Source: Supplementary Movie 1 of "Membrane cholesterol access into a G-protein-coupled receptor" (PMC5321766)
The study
The authors change the amount of cholesterol in the membranes of cultured C6 rat glioma cells and measure ligand binding to the adenosine A2A receptor, a G-protein-coupled receptor. They combine this with computer simulations of the receptor in a membrane.

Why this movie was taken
It is a check on the state of the living cells during the treatments. Three conditions are filmed: control, 5 mM methyl-β-cyclodextrin (MβCD, which removes cholesterol from membranes) and 1 mM water-soluble cholesterol (WSC, which adds cholesterol). Text names the condition: the file opens on a title card "Control cells" and ends in a section labelled "1 mM WSC", so the conditions seem to be shown one after another; where the MβCD section falls is presumed, not confirmed. The image is greyscale; no fluorescent marker is mentioned and the imaging mode is not stated. 1 frame per minute for 100 min; a clock (h:min:s) is printed top right and probably restarts for each condition. Scale bar 75 µm.

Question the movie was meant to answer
How do the number, shape and division of the cells under each treatment compare with control cells over this time?

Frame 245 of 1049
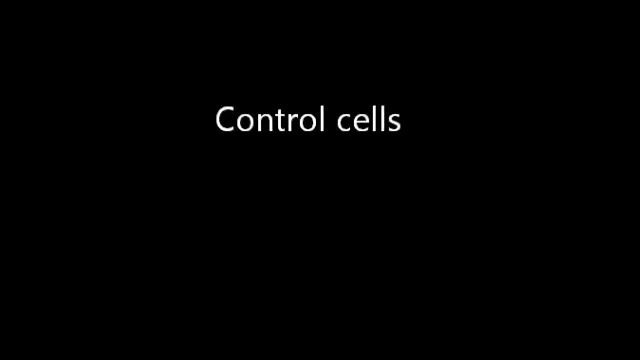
C6 cells are a proliferative line from a rat glioma that grows attached to the dish, each cell held spread by integrin adhesions and an actin cortex tied to its plasma membrane. Cholesterol packs between the phospholipids of that membrane, stiffens and orders it, and can also contact embedded proteins such as the adenosine A2A receptor, whose seven helices carry adenosine signals to G proteins. The cells normally hold cholesterol steady by balancing synthesis, uptake and export.

The experiment overrides that balance: MβCD takes cholesterol into its ring-shaped cavity and strips it from the membrane, while WSC delivers extra. In other cells, strong depletion can weaken membrane–cortex attachment, alter adhesion, and cause rounding, blebbing or death. A change in ligand binding would therefore be hard to assign to the receptor's lipid surroundings if the cells were also detaching or dying, so this movie checks their number, shape and division over 100 minutes. That is probably only a fraction of one C6 cell cycle, so few divisions should be expected even in healthy cells.

The cells' present state is still unknown, because this frame is only the "Control cells" title. The untreated culture that follows will set the baseline.

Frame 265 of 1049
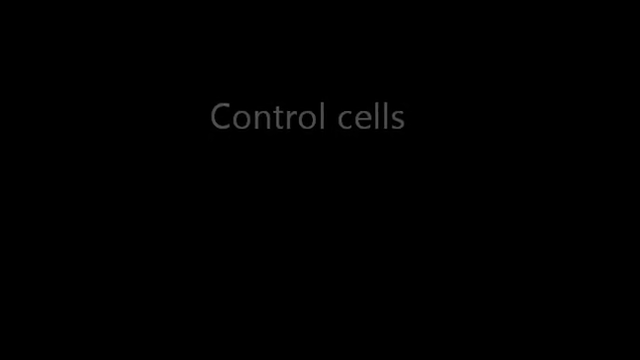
The C6 cells have still not appeared: only the "Control cells" title fades out, so this interval says nothing about their number, shape or division, and none of it counts as culture time.

The untreated cells matter as a baseline because rounding alone is not a sign of damage. In cultured adherent cells generally, a cell entering mitosis loosens most of its adhesions and its actomyosin cortex tightens, rounding it up for roughly an hour or less before two daughters spread again. A dying or detaching cell can look just as round, but it typically blebs, shrinks or floats off without producing daughters. Any rounding under MβCD or WSC will therefore have to be judged by what the cell does next, and by how often control cells do the same.

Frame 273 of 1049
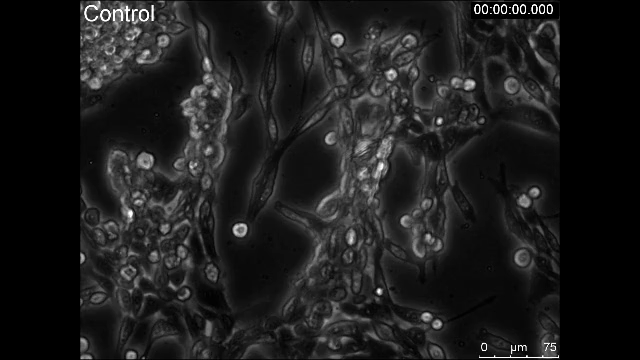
The untreated C6 cells now appear at clock zero, as a living, mixed population. Many are firmly attached and stretched into spindles with long, thin processes, a shape that needs adhesions at both ends and a cytoskeleton holding the cell extended. They align into cords and heap into multilayered clumps, leaving bare substrate between. Glioma cells in general are poorly restrained by contact and adhere to one another through cadherins, which probably explains why they pile up here while open space remains.

Rounded cells are already common without any cholesterol manipulation, so rounding alone cannot be blamed on MβCD or WSC. Their brightness and halos, which suggest phase contrast, come from thickness rather than any marker. Larger single ones may be in mitosis, and touching pairs may be new daughters; small, very bright ones may be dying or loosely attached. One time point cannot separate these, nor show any division or movement.

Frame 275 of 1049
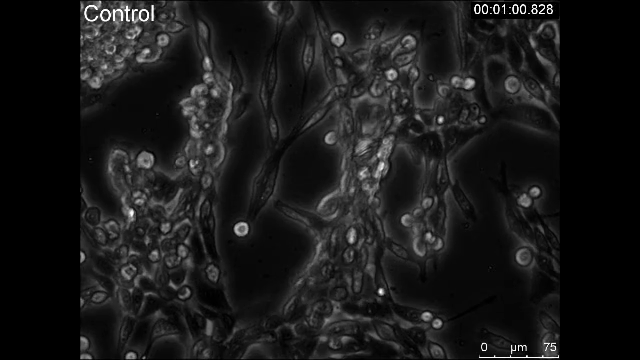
Over the first minute, the untreated C6 cells keep their attachments and overall arrangement: spindle cells stay stretched, and the cords and clumps hold together. Stable adhesions and a tensioned cytoskeleton would explain this; a minute is also short compared with the usual pace of cell crawling or division. No cell visibly divides.

The clearest local change is beside the clumped cord at left, where a rounded body bulging from the cord's edge becomes smaller, rounder and dimmer. It may be a bleb, a patch of membrane pushed off the cortex by internal pressure, now being pulled back by actomyosin; in other cells, blebs retract within a minute or two. A small loose cell tilting or leaving focus would look similar, and one interval cannot decide between them.

Rounded and spread cells alike shift by about a micrometre, because the whole field drifts. Even the isolated round cell near the spindle tip moves less than a micrometre beyond its spread neighbours, so this minute gives no sign that rounded cells are more weakly anchored.

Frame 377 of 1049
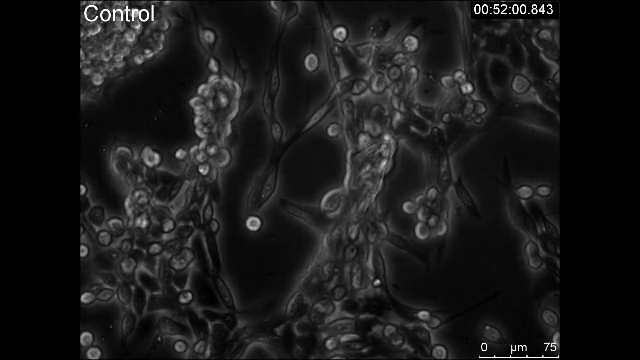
The untreated C6 culture is dividing and remodelling its attachments, with no sign of general collapse. Near the right edge, the large round cell furrows at about 13–16 minutes and becomes two touching bodies that stay paired; this is very probably cytokinesis, in which an actomyosin ring pinches the cell in two. At the lower margin, a flattened cell rounds up by about 25 minutes, stays round, lengthens at 49–50 and is furrowing by 52, so mitosis here takes a cell from spread to splitting in under an hour. Just above the right-edge division, two round cells become lemon-shaped, as daughters do when they rebuild adhesions, though their division was not seen. A spindle cell in the upper centre rounds up by 18 minutes and is still undivided, probably also in mitosis.

Rounding has other outcomes too: a large round cell at upper right becomes angular and slightly broader without dividing, perhaps partly respreading, while the isolated one near the spindle tip stays round and drifts about 10 µm. The left clump looks more compact, probably through contraction and cell–cell adhesion. Beside it, the body I suggested was a retracting bleb persists with a changing, knobbly outline, so a small blebbing cell now looks likelier.

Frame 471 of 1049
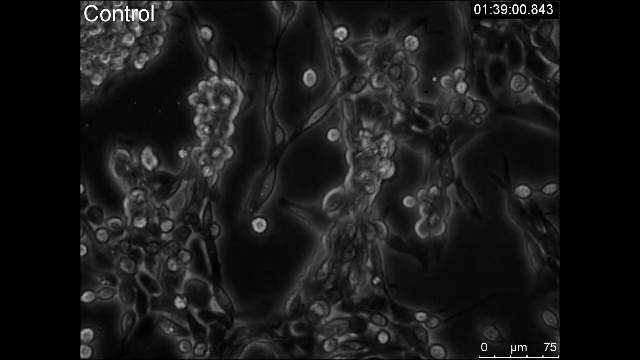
The untreated C6 culture is still completing divisions and losing an occasional cell. At the lower margin, the furrowing cell finishes splitting by about 54 minutes; one daughter flattens into an oval by about 69, while its sister stays round and bright to the end, so even untreated sisters rebuild adhesions at different speeds. The two bodies from the right-edge division flatten against their spindle neighbour by about 80 minutes, as daughters do when integrin adhesions reform, which supports cytokinesis. The lemon-shaped pair above moves apart, from about 17 to 25 µm between centres, still joined by a thin strand that may be an intercellular bridge or retraction fibre.

The knobbly cell beside the left clump keeps blebbing and sheds small fragments in the last few minutes, probably by apoptosis. A round cell at lower left also turns irregular, a possible second death.

The central cord's right edge becomes lobed from about an hour, most clearly after 85 minutes, as cells there round up, probably as contraction and cell–cell adhesion outpull substrate attachment. The upper-centre round cell drifts and stays undivided, so my mitosis reading is weaker: about 80 minutes round is long, and delayed mitosis or loose attachment is possible.

The control baseline thus includes rounding, clumping and some probable death, while most spindle cells stay spread.

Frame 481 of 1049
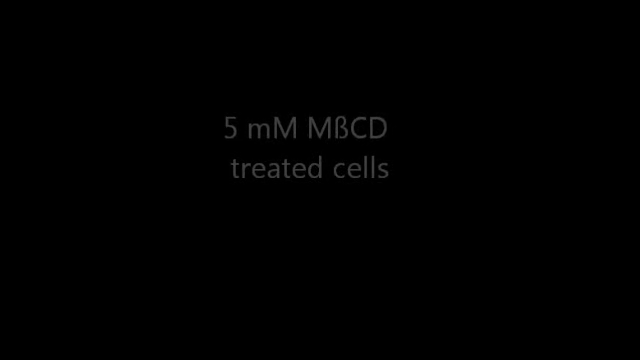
The untreated C6 cells leave view at 99 minutes, and only the "5 mM MβCD treated cells" title follows, so no response to cholesterol removal is visible yet. The fate of control cells still round, including the undivided upper-centre one, stays unresolved. The title confirms that depletion comes next.

In other cultured cells, millimolar MβCD removes much of the accessible plasma-membrane cholesterol within minutes to about an hour, faster than synthesis can usually replace it. If C6 cells behave similarly, most of the loss should fall within a 100-minute recording, though whether MβCD is added at clock zero or earlier is not stated. Direct membrane damage would probably appear as many spread cells retracting, blebbing or detaching together, beyond the scattered rounding and occasional probable death in controls. Intact spindles and continuing divisions would argue against gross toxicity, but would not measure cholesterol or receptor binding.

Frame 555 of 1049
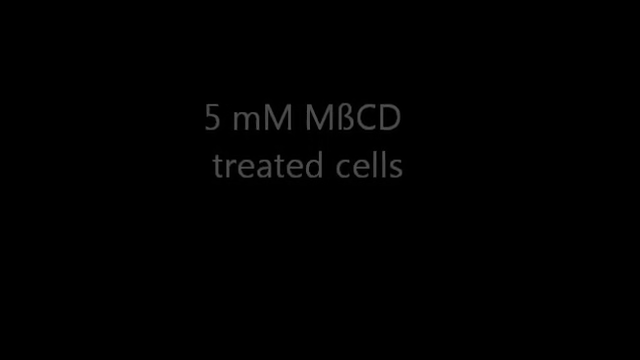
No MβCD-treated C6 cell is visible yet: the title naming the treatment stays up and then fades, so this interval shows neither damage nor tolerance and adds no culture time.

When the cells appear, division will be a useful test alongside attachment. In other cells, cytokinesis depends on the lipid make-up of the cleavage furrow as well as on its actomyosin ring, and strong cholesterol loss can disturb furrow signalling or the final separation of daughters. Daughters that separate and spread under MβCD would therefore suggest that the membrane still supports these steps. A lack of divisions would be weak evidence of harm, because few cells enter mitosis in 100 minutes. If the treated cells are a different culture or field, which is likely but not stated, differences in starting density and clumping must not be mistaken for drug effects.

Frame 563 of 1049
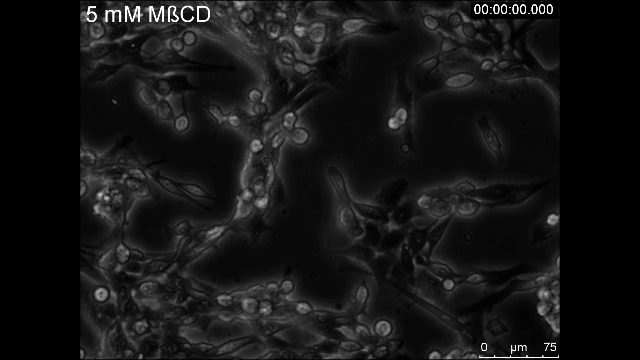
The MβCD-labelled C6 cells start their recording attached and organised much like the controls. Spindles keep long processes, cords and multilayered clumps hold together, and rounded cells are scattered among them, so adhesion and cortical tension are still holding most cells spread. The clock reads zero, but how long these cells have already met MβCD is unknown; the frame therefore shows either cells before much cholesterol loss or early tolerance of it.

The arrangement differs from the control field, so each cell must be compared with its own start. The large round cell at the lower margin, about 16 µm across, could be in mitosis, and the bright touching pair beside a thin process in the upper right could be new daughters or loosely attached cells. Granular, knobbly clusters at the left and right edges may include dying cells; because they are present at clock zero, they cannot be counted as damage arising during this recording.

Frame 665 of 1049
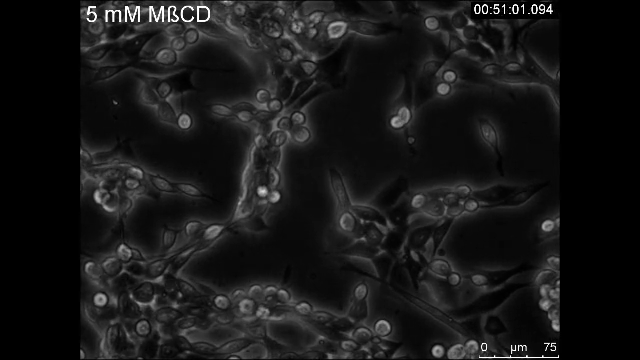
MβCD-treated C6 cells keep dividing, even as many pull in their edges. Three cells very probably complete cytokinesis, so the membrane and actomyosin ring still support furrowing here. Within the right-hand spindle group, an oval cell parts into two blebbing bodies at about 3–6 minutes; one flattens to a dim oval by about 40 while its sister stays round. In the upper right, a flattened oval cell rounds up by about 12 minutes, furrows at 32–34 and leaves two daughters still round at 51. In the clump at the top, a large round cell lengthens and pinches in two at 29–33 minutes, and its daughters are already losing their round outlines by 49.

Elsewhere, cell bodies become rounder and smoother along cords and clumps, and fine processes beside the left spindles withdraw. The lone right-hand spindle draws up around its nucleus, leaving a tail. Cholesterol loss could weaken adhesions or shift cortical tension, but controls also rounded and clumped. Most cells remain anchored, with no mass detachment.

The left knobbly cluster becomes large smooth lobes by 9 minutes rather than fragmenting, which weakens my suggestion that it was dying; swelling or blebbing remains possible. The lower-margin round cell stays undivided, and the bright pair has not spread, so both mitotic readings are weaker.

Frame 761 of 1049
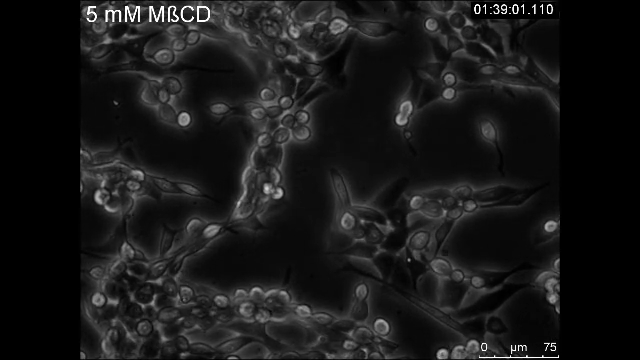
The MβCD-treated C6 cells keep drawing in their edges, but one cell at a time and without giving up their anchorage. In the upper-left group, a flat, angular cell withdraws its dark extension and is compact and round by the end. Among the right-hand spindles, a flat cell thickens into an oval with a visible nucleus after about 83 minutes. The lone spindle is now a teardrop on a thinner tail. Cholesterol loss may be weakening adhesions or shifting cortical tension, though early mitosis could also explain the oval cell, and controls rounded too.

Daughters differ in how soon they respread. The two in the top clump lose their round shape by about 65 minutes, some 30 minutes after furrowing, one becoming a low crescent and the other probably a thin, dark, irregular sheet. The upper-right daughters stay paired and round at least 65 minutes after dividing, and the right-hand group's round sister for more than 90. Some cells can therefore probably still rebuild adhesions under MβCD, and since a control daughter also stayed round, slow respreading is not clearly a drug effect. No further division is evident, and the lower-margin round cell still has not divided, making ordinary mitosis unlikely.

Long processes and thin sheets persist, with no mass detachment or widespread fragmentation. This argues against acute gross toxicity, not against subtler membrane effects.

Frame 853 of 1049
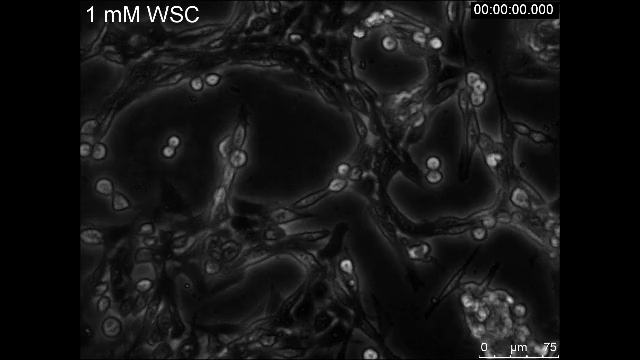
The C6 cells in the WSC section begin well attached. Spindles lie end to end in long cords that arch around bare substrate, which takes firm adhesions and strong cell–cell contact, while a dense, knobbly aggregate at lower right shows that some cells hold to each other more than to the dish. This is a different field at clock zero, so its layout cannot be read as a response to cholesterol, and prior exposure is unknown.

Several pairs of similar-sized round cells sit in or beside the gaps. They are probably recent daughters, and the left pair, one round and one teardrop-shaped, may be starting to respread. A rounded cell about 16 µm wide on the short upright cord could be in mitosis.

WSC is usually cholesterol carried in MβCD, which donates it to membranes. Other cells buffer the excess by esterifying it into lipid droplets and reducing synthesis, so gross shape may change little. Whether these pairs spread will test adhesion.

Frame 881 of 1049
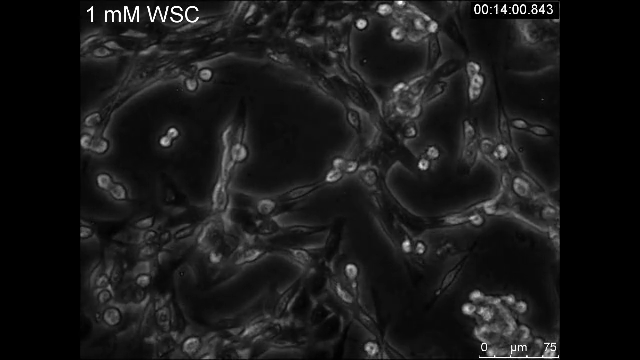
Several WSC-treated C6 cells are pulling in their edges within 14 minutes, so contraction and cell–cell adhesion are locally outpulling attachment to the dish. The lower-right aggregate withdraws its spiky fringe by about 10 minutes and becomes a bunch of round cells, while the neighbouring spindle shortens and thickens. Between the lower cords, a flat angular cell rounds up by 7 minutes. Added cholesterol could alter adhesion or cortical tension, but handling or a temperature change at the start could too, and controls also clumped. Long cords and many spindles stay anchored.

The round pairs are not respreading. The left pair's teardrop cell becomes oval and presses against its partner, while the pair in the right-hand gap shrinks and turns knobbly from about 10 minutes, so my reading of it as healthy new daughters is weaker; blebbing or early death is possible. Below the curved cord, an irregular two-lobed body separates into two compact cells by about 4 minutes, perhaps finishing division, or simply two cells retracting. The round cell on the upright cord remains undivided.

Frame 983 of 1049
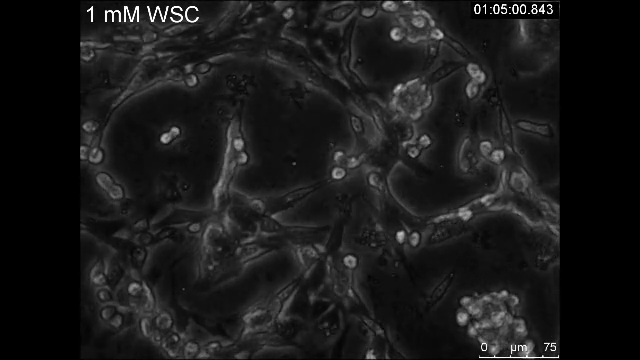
The WSC-treated C6 cells can still divide while many clusters tighten. On the upright cord, the round cell I suspected was in mitosis furrows at about 22–25 minutes and becomes two smaller touching bodies by 27; both are still round at 65. At lower left, another large round cell lengthens at about 24 minutes, pinches in two by 28–30, and its two halves move roughly 20 µm apart. Both are very probably cytokinesis, so the cortex and membrane support furrowing and separation here.

Adhesion is being rebuilt in some places. The two lemon-shaped cells at far right, initially narrowly joined, flatten into one elongated outline by about 56 minutes, probably daughters spreading side by side, although re-fusion is possible. One round cell beneath the upper-left cord also flattens against it. Elsewhere, the upper-right clump rounds up and the lower-left cells draw together, as if contraction and cell–cell adhesion outpull the substrate.

The knobbly pair has not fragmented, weakening my early-death suggestion. Granular patches appear and shift over bare substrate; they may be debris or undissolved cholesterol, and no visible cell breaks up to produce them.

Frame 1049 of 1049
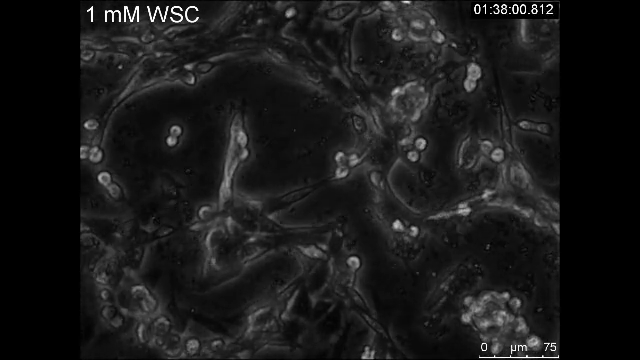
The WSC-treated C6 cells end the recording still anchored, and some are rebuilding adhesions. The two daughters on the upright cord, still round at 65 minutes, now lie flatter against it, which supports the division I inferred and suggests that adhesion is re-forming. The lower cell of the central trio is drawn out toward its spindle neighbour from about 76 minutes, as if held by a cell–cell contact. The knobbly pair in the right-hand gap becomes two smooth, separate round cells, so early death now looks unlikely there. The compact pair below the curved cord instead turns irregular and uneven from about 76 minutes, perhaps blebbing or dying.

The left floating pair only rotates and rounds, so it is weakly attached. Drifting granules now obscure the lower-right spindle, leaving its fate unclear.

Across the three conditions, scattered rounding and clumping accompany at least two very probable divisions each, three of them under MβCD, without mass detachment. That argues against gross toxicity over this time, but single fields cannot compare division rates or show membrane cholesterol.

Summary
C6 glioma cells stay spread through integrin adhesions and a membrane-tied actin cortex. Contraction and cell–cell adhesion pull them into cords and clumps, and dividing cells round up and then respread. MβCD removes membrane cholesterol and WSC adds it; the movie shows neither exchange directly.

In controls, a round cell near the right edge split at 13–16 minutes and its daughters had flattened by about 80. A second cell, at the lower margin, rounded by about 25 minutes and split at 51–54; one daughter flattened while its sister stayed round. One small cell beside the left clump kept blebbing and shed fragments near the end, probably by apoptosis, and the central cord became lobed from about an hour.

Under MβCD, three cells very probably divided: one in the right-hand spindle group at 3–6 minutes, one in the top clump at 29–33, and one in the upper right that rounded by 12 and furrowed at 32–34. The top-clump daughters lost their round shape within about 30 minutes; the upper-right pair stayed round to the end. Other cells drew in their edges one by one.

Under WSC, the lower-right aggregate withdrew its fringe by about 10 minutes and more clusters tightened later. The round cell on the upright cord divided at 22–27 minutes, its daughters lying flatter by 98, and another at lower left divided at 24–30. All three populations remained largely anchored.

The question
The movie answers this partly. Cell number shows no obvious collapse under either treatment, because cells neither detach in mass nor fragment widely, but I made no full counts and cells overlap in clumps. Shape changes in every condition: rounding and clumping occur in controls too, edge withdrawal continues through MβCD, and compaction in WSC is marked. I cannot rank these reliably. I found at least two very probable divisions in control, three in MβCD and two in WSC, so neither treatment blocks division, but these are minimum numbers from single fields and give no rates.

The best evidence is frames 273–471 (control), 563–761 (MβCD) and 853–1049 (WSC). Different layouts and unknown prior exposure limit the comparison, and subtle toxicity remains possible.

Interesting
1. Sister cells respread at very different speeds. In control and MβCD alike, one daughter flattened while its sister stayed round for at least 45 minutes (control) or 90 (MβCD). Unequal contact with neighbours or unequally inherited adhesions could explain it; a slowing by cholesterol loss is possible but not shown. I am confident of the differences, not their cause. Time many divisions with labelled actin and paxillin, noting neighbours, with and without cholesterol restoration.

2. Cords and clumps compact even in controls. Contractility and cell–cell adhesion probably outpull the substrate, but handling or temperature could contribute. I am confident of the compaction, not its cause. Inhibit myosin II or block N-cadherin in several matched fields, with temperature held steady and logged.

3. Granules spread over bare substrate during WSC, mostly after about an hour, while a bare patch in the MβCD field stayed clean. They could be undissolved cholesterol, which would lower the delivered dose, or cell debris. I am fairly sure they accumulate, unsure what they are. Film WSC medium without cells, stain with filipin and view under polarised light.

